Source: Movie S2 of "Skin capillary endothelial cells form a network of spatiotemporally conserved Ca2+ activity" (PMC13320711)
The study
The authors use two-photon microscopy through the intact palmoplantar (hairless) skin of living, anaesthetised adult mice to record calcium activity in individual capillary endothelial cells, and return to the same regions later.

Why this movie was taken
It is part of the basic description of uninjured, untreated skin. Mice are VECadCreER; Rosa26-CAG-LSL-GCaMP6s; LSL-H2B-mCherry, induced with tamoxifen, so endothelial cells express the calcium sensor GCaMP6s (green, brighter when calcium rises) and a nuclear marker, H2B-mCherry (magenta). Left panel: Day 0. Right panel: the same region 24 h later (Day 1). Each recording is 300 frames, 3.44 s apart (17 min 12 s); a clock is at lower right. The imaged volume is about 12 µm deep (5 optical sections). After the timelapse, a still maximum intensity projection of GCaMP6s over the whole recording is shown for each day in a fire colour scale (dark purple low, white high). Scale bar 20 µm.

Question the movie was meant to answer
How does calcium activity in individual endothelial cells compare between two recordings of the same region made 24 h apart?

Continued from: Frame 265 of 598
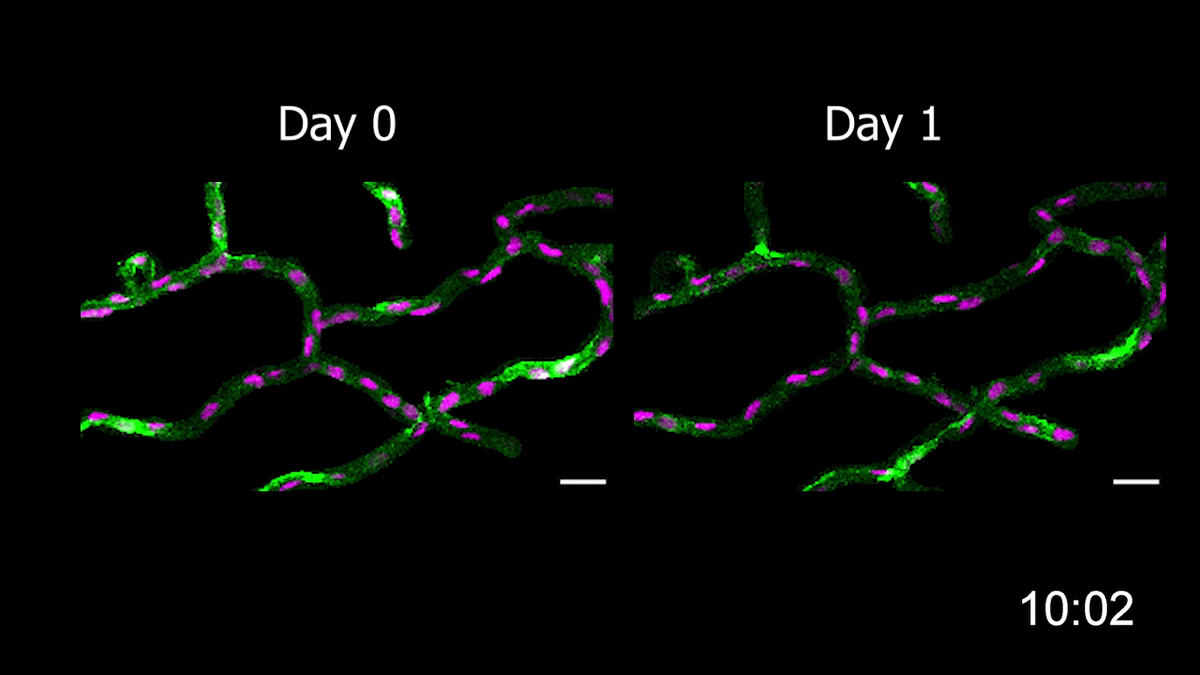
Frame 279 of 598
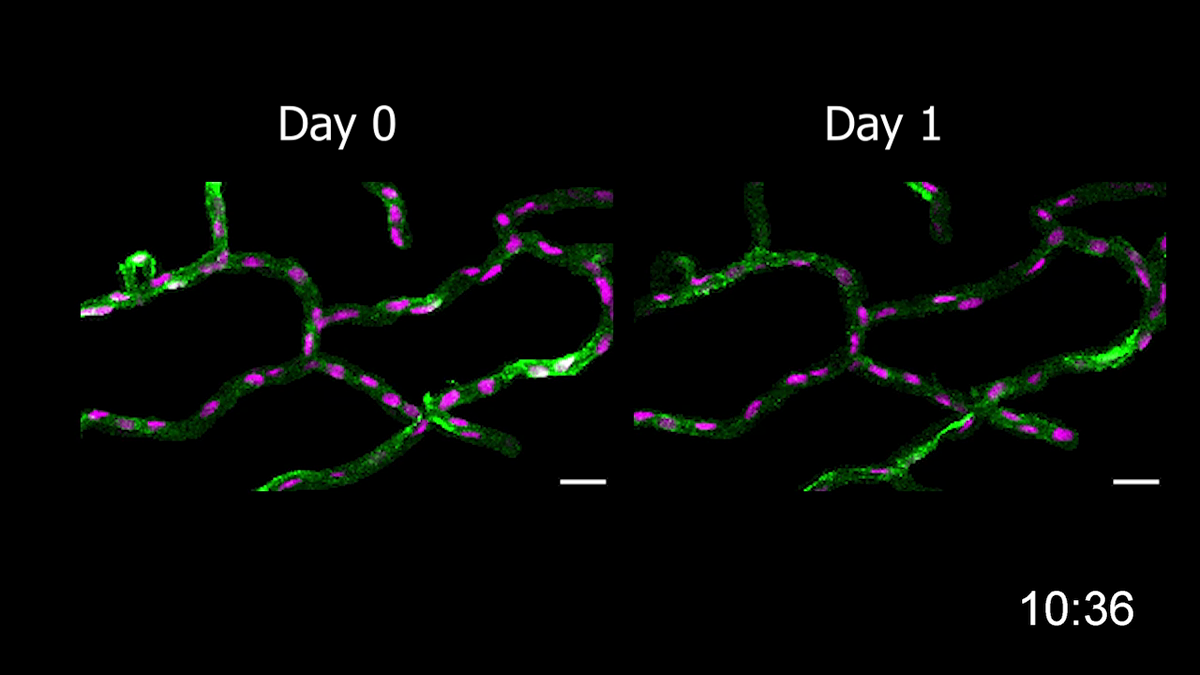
Single cells on Day 0 are firing sharply next to neighbours whose calcium stays up much longer. A thin strip along the bend lights at 10:08 and is off by 10:15, as wall left of the side-branch junction flares and weakens. The brief bend rise fits one ER release that is rapidly cleared. In the lower-left stretch, GCaMP6s extends inward between 10:02 and 10:08, then fades over about 15 s without passing the next bend, so calcium probably spread along one long cell or into one neighbour. The small loop instead strengthens by 10:15 and is still high at 10:36, another of its prolonged rises. A short process projecting from the wall at the crossing also steps up by 10:12 and holds its level, while the base of the stub beneath it fires only from about 10:22, peaking at 10:32. A farther middle-branch cell fires at 10:36.

On Day 1, the lower branch peaks near its fork at 10:08 and declines, leaving the steadily bright strip beside the crossing. The side-branch junction falls after 10:05, but a thin strip from it toward the bend fires at 10:22–10:29. The curved segment stays active on both days.

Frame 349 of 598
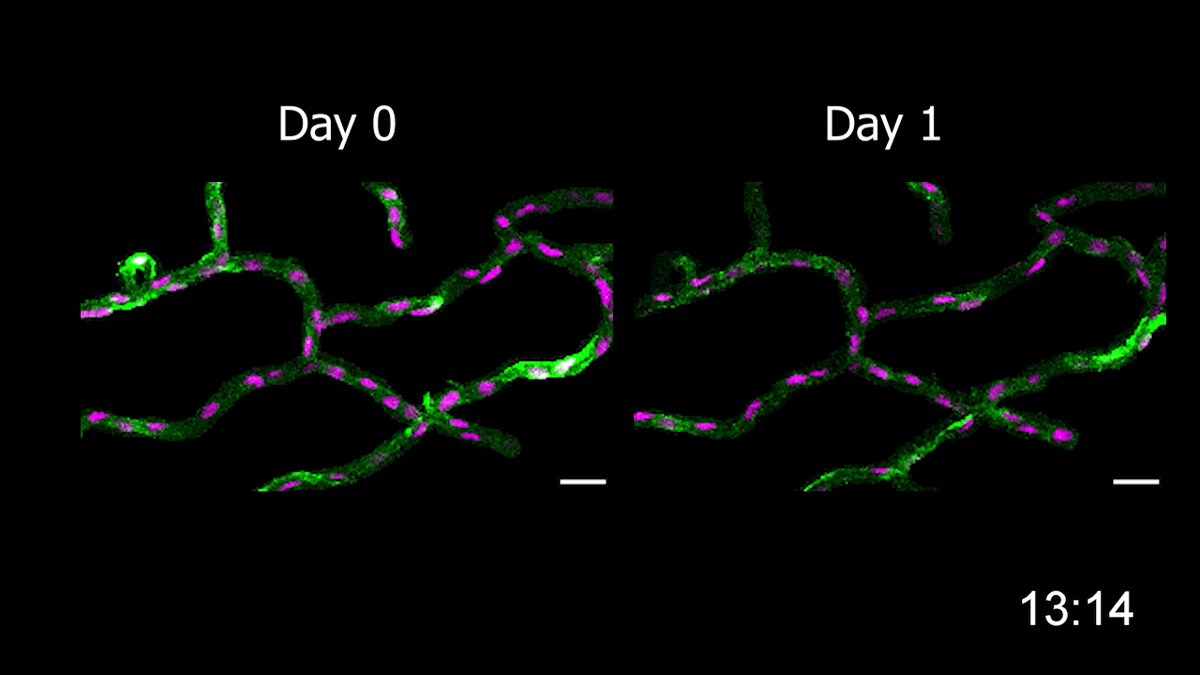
Endothelial cells with earlier activity are firing again, and the size of the responding group changes each time. In the Day 0 upper-border fragment, GCaMP6s starts rising at the upper end by 11:55, is strong around the uppermost nucleus at 12:23, reaches toward the next by 12:47 and has weakened by 13:14, without the lowest nucleus joining. This favours separate cells that only sometimes fire together, over one long cell behind the three-nucleus surge at 9:20.

On Day 0, the bend flares at 12:23, and by 12:47 activity is a thin strip from the side-branch junction toward the connecting segment, probably involving neighbours. The side branch (11:03), the lower-border stretch (11:28) and the lower-left stretch (12:47) each rise briefly. The small loop and far middle-branch cell are high again at 13:14. The short process at the crossing stays high throughout, now for about three minutes, which needs continuing calcium release or entry and cannot be a single ER release.

On Day 1, the lower-left end is high at 11:03. The wall from bend to connecting segment lights at 11:55, with the lower-border stretch; activity then peaks near the lower fork at 12:23, again permitting local spread. The curved segment stays active on both days, and the site just up the Day 1 curve pulses again at 11:24, 12:23 and 13:11.

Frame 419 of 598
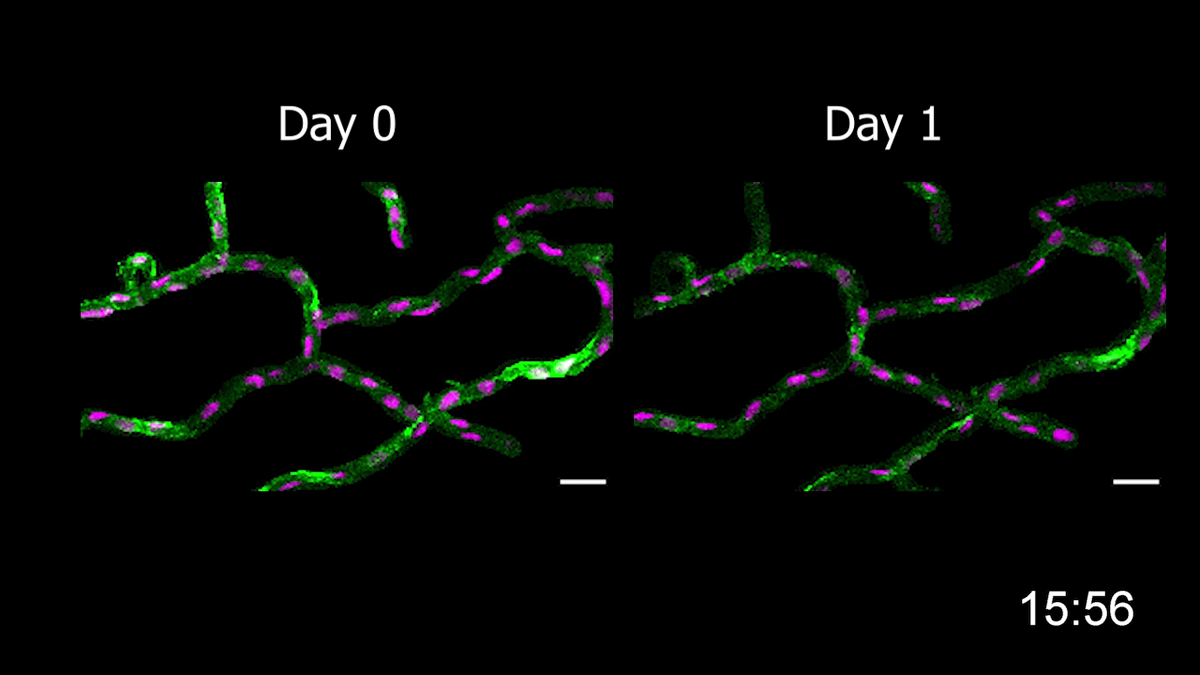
Endothelial cells are still taking turns, and sustained signals can also end abruptly: the short process at the Day 0 crossing drops to its old level at about 14:10, after some four minutes up. The Day 0 loop stays high to 14:09, subsides by 15:04 and refires at 15:28. The Day 1 loop shows faint signal at 13:42 and a brighter patch at 15:28, gone by 15:56, so some cells there respond. Because its nucleus is barely visible that day, the weaker signal may come from depth and is not evidence that they fire less.

In the Day 0 middle branch, GCaMP6s expands from a spot at 13:14 across two nuclei at 13:42, falls, rises again over much the same stretch at about 14:07 and is gone by 14:37, suggesting that neighbours were recruited together twice. The corresponding Day 1 branch fires more briefly at 14:37. On Day 0, a thin strip lights from bend to connecting segment at 15:28, with the lower branch beside the crossing; the lower-left and lower-border stretches follow at 15:56.

On Day 1, the upper-border fragment is high at its upper end at 13:42–14:09, and the lower-border stretch flares at 15:28. The curved segment stays active on both days, brightening slowly on Day 0.

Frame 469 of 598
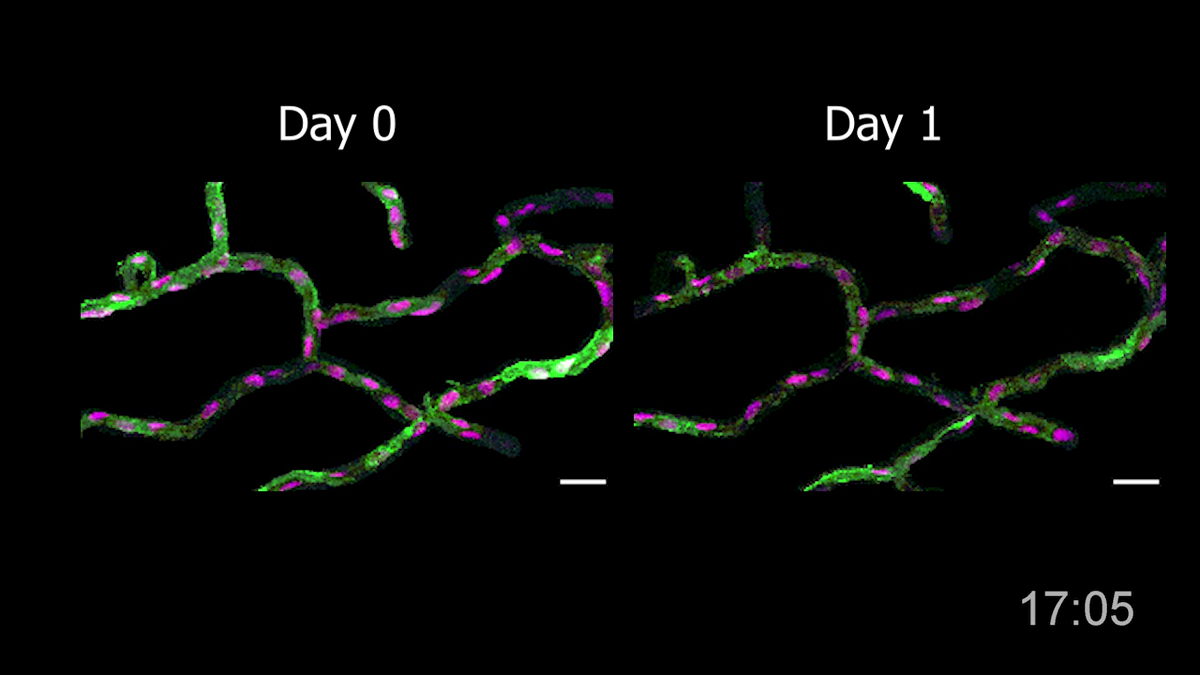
Endothelial cells are still firing separately as the recording ends, and adjoining cells differ in how long their calcium stays up. On Day 1, the lower branch flares from its fork toward the crossing at 16:13 and is down by 16:34, while the thin strip beside the crossing keeps the steady level it has had all along. That favours a separate cell, or a compartment with its own sustained calcium or more sensor. The lower-border stretch fires at 16:37 and again at 17:01–17:05.

In the Day 1 upper-border fragment, the lower part lights first at 16:13 and fades as the upper end climbs, bright by 16:47, so activity there passes from one part to the other. The side-branch junction fires at 16:20, and the connecting segment is quiet by 16:34. On Day 0, activity passes from the lower-border stretch at 16:13 to the lower branch at 16:23–16:58. The Day 0 curved segment is now about a fifth brighter than at the start, and calcium extends up the curve after 16:44, so a neighbour joins it; its Day 1 counterpart has dimmed by about a third, though slow focus drift could contribute to both trends.

The clock then stops as the maximum projection fades in, so brightening after 17:05 is not new calcium activity.

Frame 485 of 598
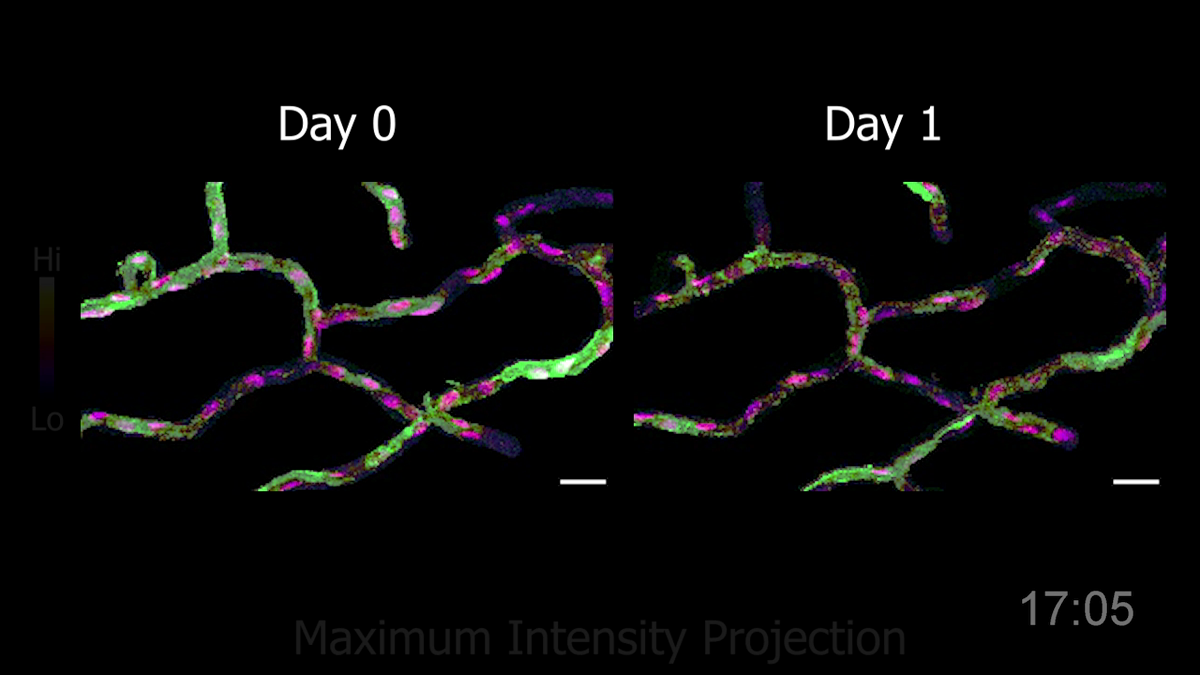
The endothelial cells show no new calcium activity here: the clock stays at 17:05 while the last live image blends into the GCaMP6s projection. That projection keeps the highest calcium signal each piece of wall reached, so a cell that fired once can look like one that fired repeatedly, and the turn-taking between neighbours is lost.

Even partly faded in, it suggests that peak activity is uneven along the plexus. On Day 0, cells of the upper-left vessel, small loop, side branch and bend emerge as a nearly continuous responsive stretch, whereas the upper-right vessel stays low on both days although its nuclei are visible. The middle of the lower-left vessel and the outer stub are low on Day 0 but reach somewhat higher on Day 1. The Day 1 side branch stays low beyond the junction. Its nuclei were almost invisible throughout that recording, so its cells were probably at the edge of the imaged depth, and this low signal cannot be read as cells going quiet. The finished projection will be a safer comparison.

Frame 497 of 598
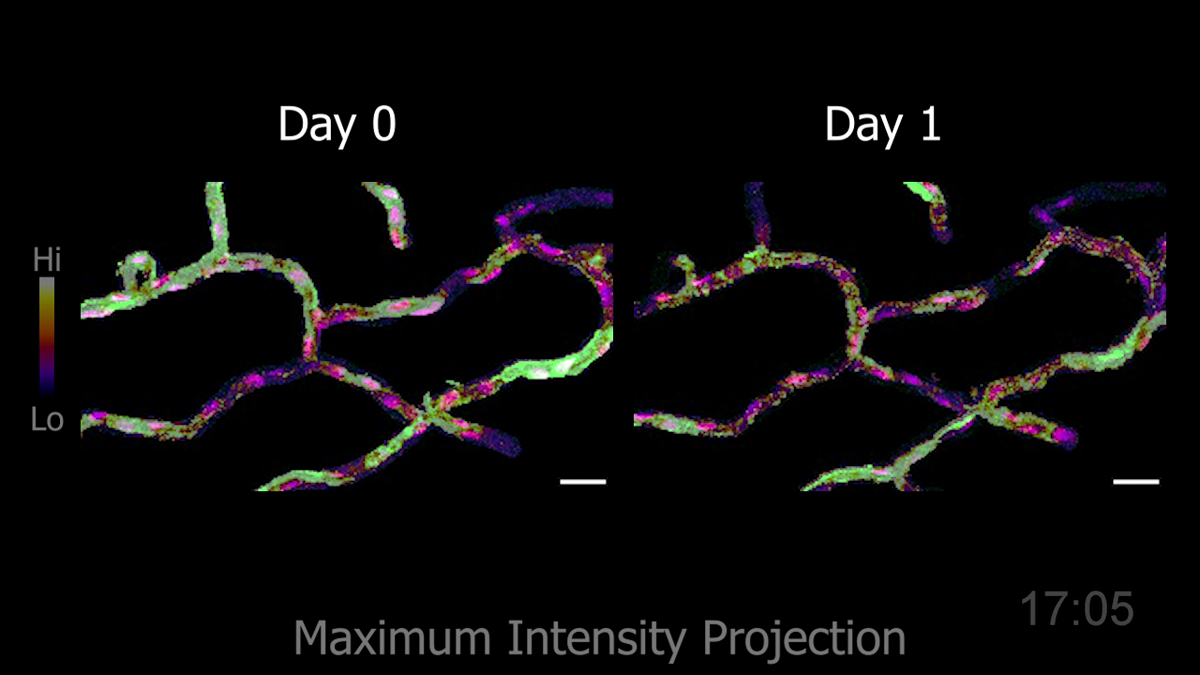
The endothelial cells show no new activity: the clock is still held at 17:05 while the projection of each cell's peak GCaMP6s replaces the last live image. H2B-mCherry is still blended in, so signal over nuclei should not yet be read as calcium.

Peak calcium looks graded between neighbouring stretches, which fits cells having different responsiveness, although sensor level could contribute. The lower-left end and curved segment reach high peaks on both days, supporting persistence at those sites. Other sites differ. The upper-left vessel near its outer end is high on Day 0 but lower on Day 1; one nucleus there stays sharp on both days, so part of this may be a real change, although the outermost wall falls outside the Day 1 field. The Day 1 lower branch is more continuously high from fork to crossing, because cells near the fork reached peaks there that they did not on Day 0. Overnight persistence is therefore probably partial, with some cells changing their activity.

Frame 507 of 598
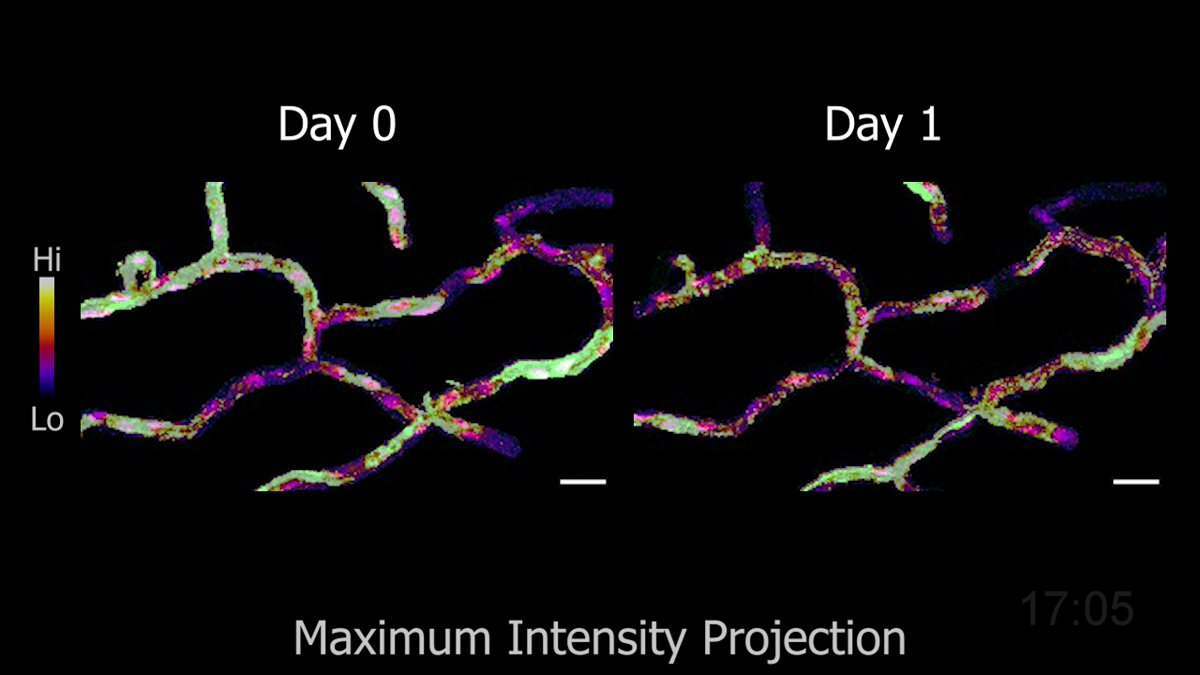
The endothelial cells show no new calcium activity. The clock remains at 17:05 and fades out, and the pattern of peak GCaMP6s along the vessels is unchanged, so these frames only display activity already recorded.

The peaks do bear on how far calcium spreads. In the Day 0 lower-left vessel, wall at the outer end reached high peaks, but levels drop beyond the bend and stay mostly low toward the connecting segment. This supports the earlier impression that flares there usually stopped near the bend, probably because cells farther along were not recruited. Weak sensor expression does not explain it if these are the same cells, because the same stretch reached intermediate levels on Day 1, with nuclei equally sharp on both days.

The stub also differs: on Day 1 intermediate to high peaks extend along most of it, leaving only its very end low. Here depth is the likely reason, since a nucleus near the tip is faint on Day 0 and strong on Day 1.

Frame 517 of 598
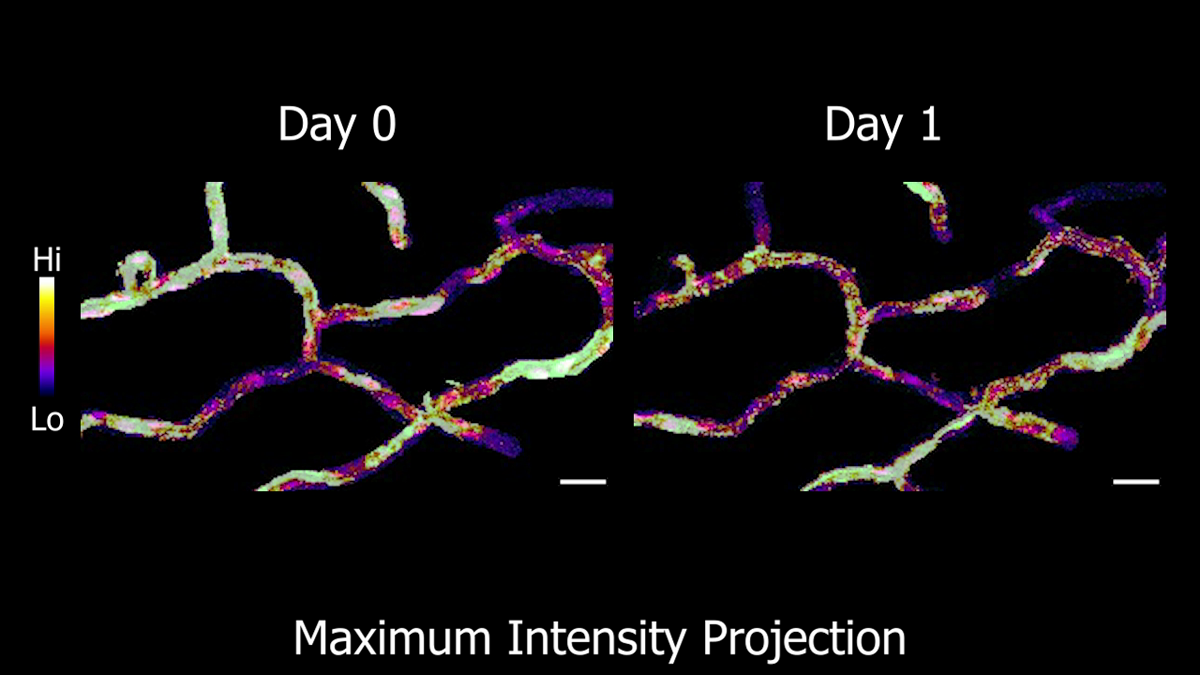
The endothelial cells show no new activity: the clock has now gone and peak GCaMP6s along the walls is unchanged, so this remains a display of the finished recordings. A maximum projection reports only the highest level reached, not how often or how long a cell fired.

One further match between days is a quiet stretch. In the middle branch, wall just short of the far junction stays low on both days, between neighbours that reached higher peaks. Its cells may be persistently unresponsive, but they could also carry little sensor. Tamoxifen-induced recombination is permanent, so a poorly labelled cell would look quiet on both days. Sites that differ overnight are harder to explain that way. Where the nuclei are equally visible on both days, as in the connecting segment, altered calcium activity is the better reading; where they have vanished, as in the side branch, imaged depth is.

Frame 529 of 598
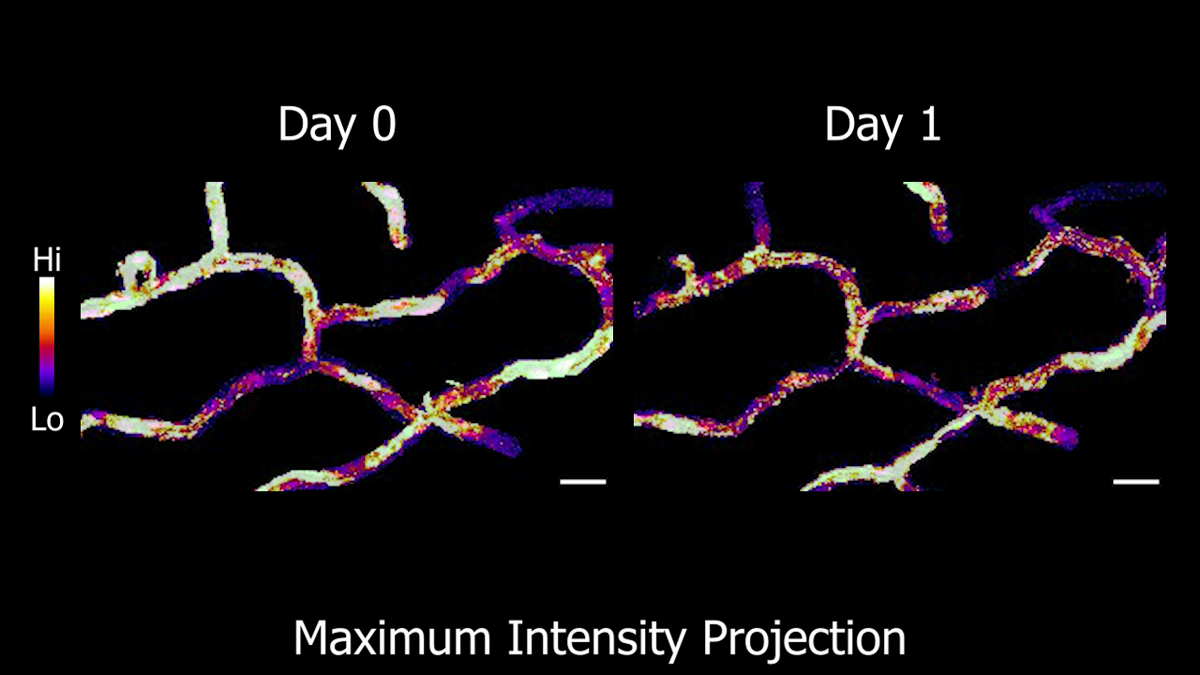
The endothelial cells show no new activity. Peak GCaMP6s along the walls is unchanged apart from a slight further fading of the overlaid last live image, so this is still the record of the finished recordings.

The vessel joining the connecting segment to the crossing is another site that differs overnight. On Day 0, its cells reached intermediate to high peaks along much of its length, and these come almost entirely from the one brief event at 2:41–2:52. On Day 1, high peaks are mostly confined to the end nearest the connecting segment, and wall toward the crossing stays low even though the adjoining lower branch and stub reached high peaks. Strong calcium rises at this junction therefore did not recruit every adjoining cell, probably because coupling was weak or those cells were less excitable. Poor sensor expression is unlikely if these are the same cells, since they reported higher calcium on Day 0, and their nuclei are sharp on both days. A cell that fires once in 17 minutes could, however, miss a second recording by chance, so this is weak evidence for an overnight change.

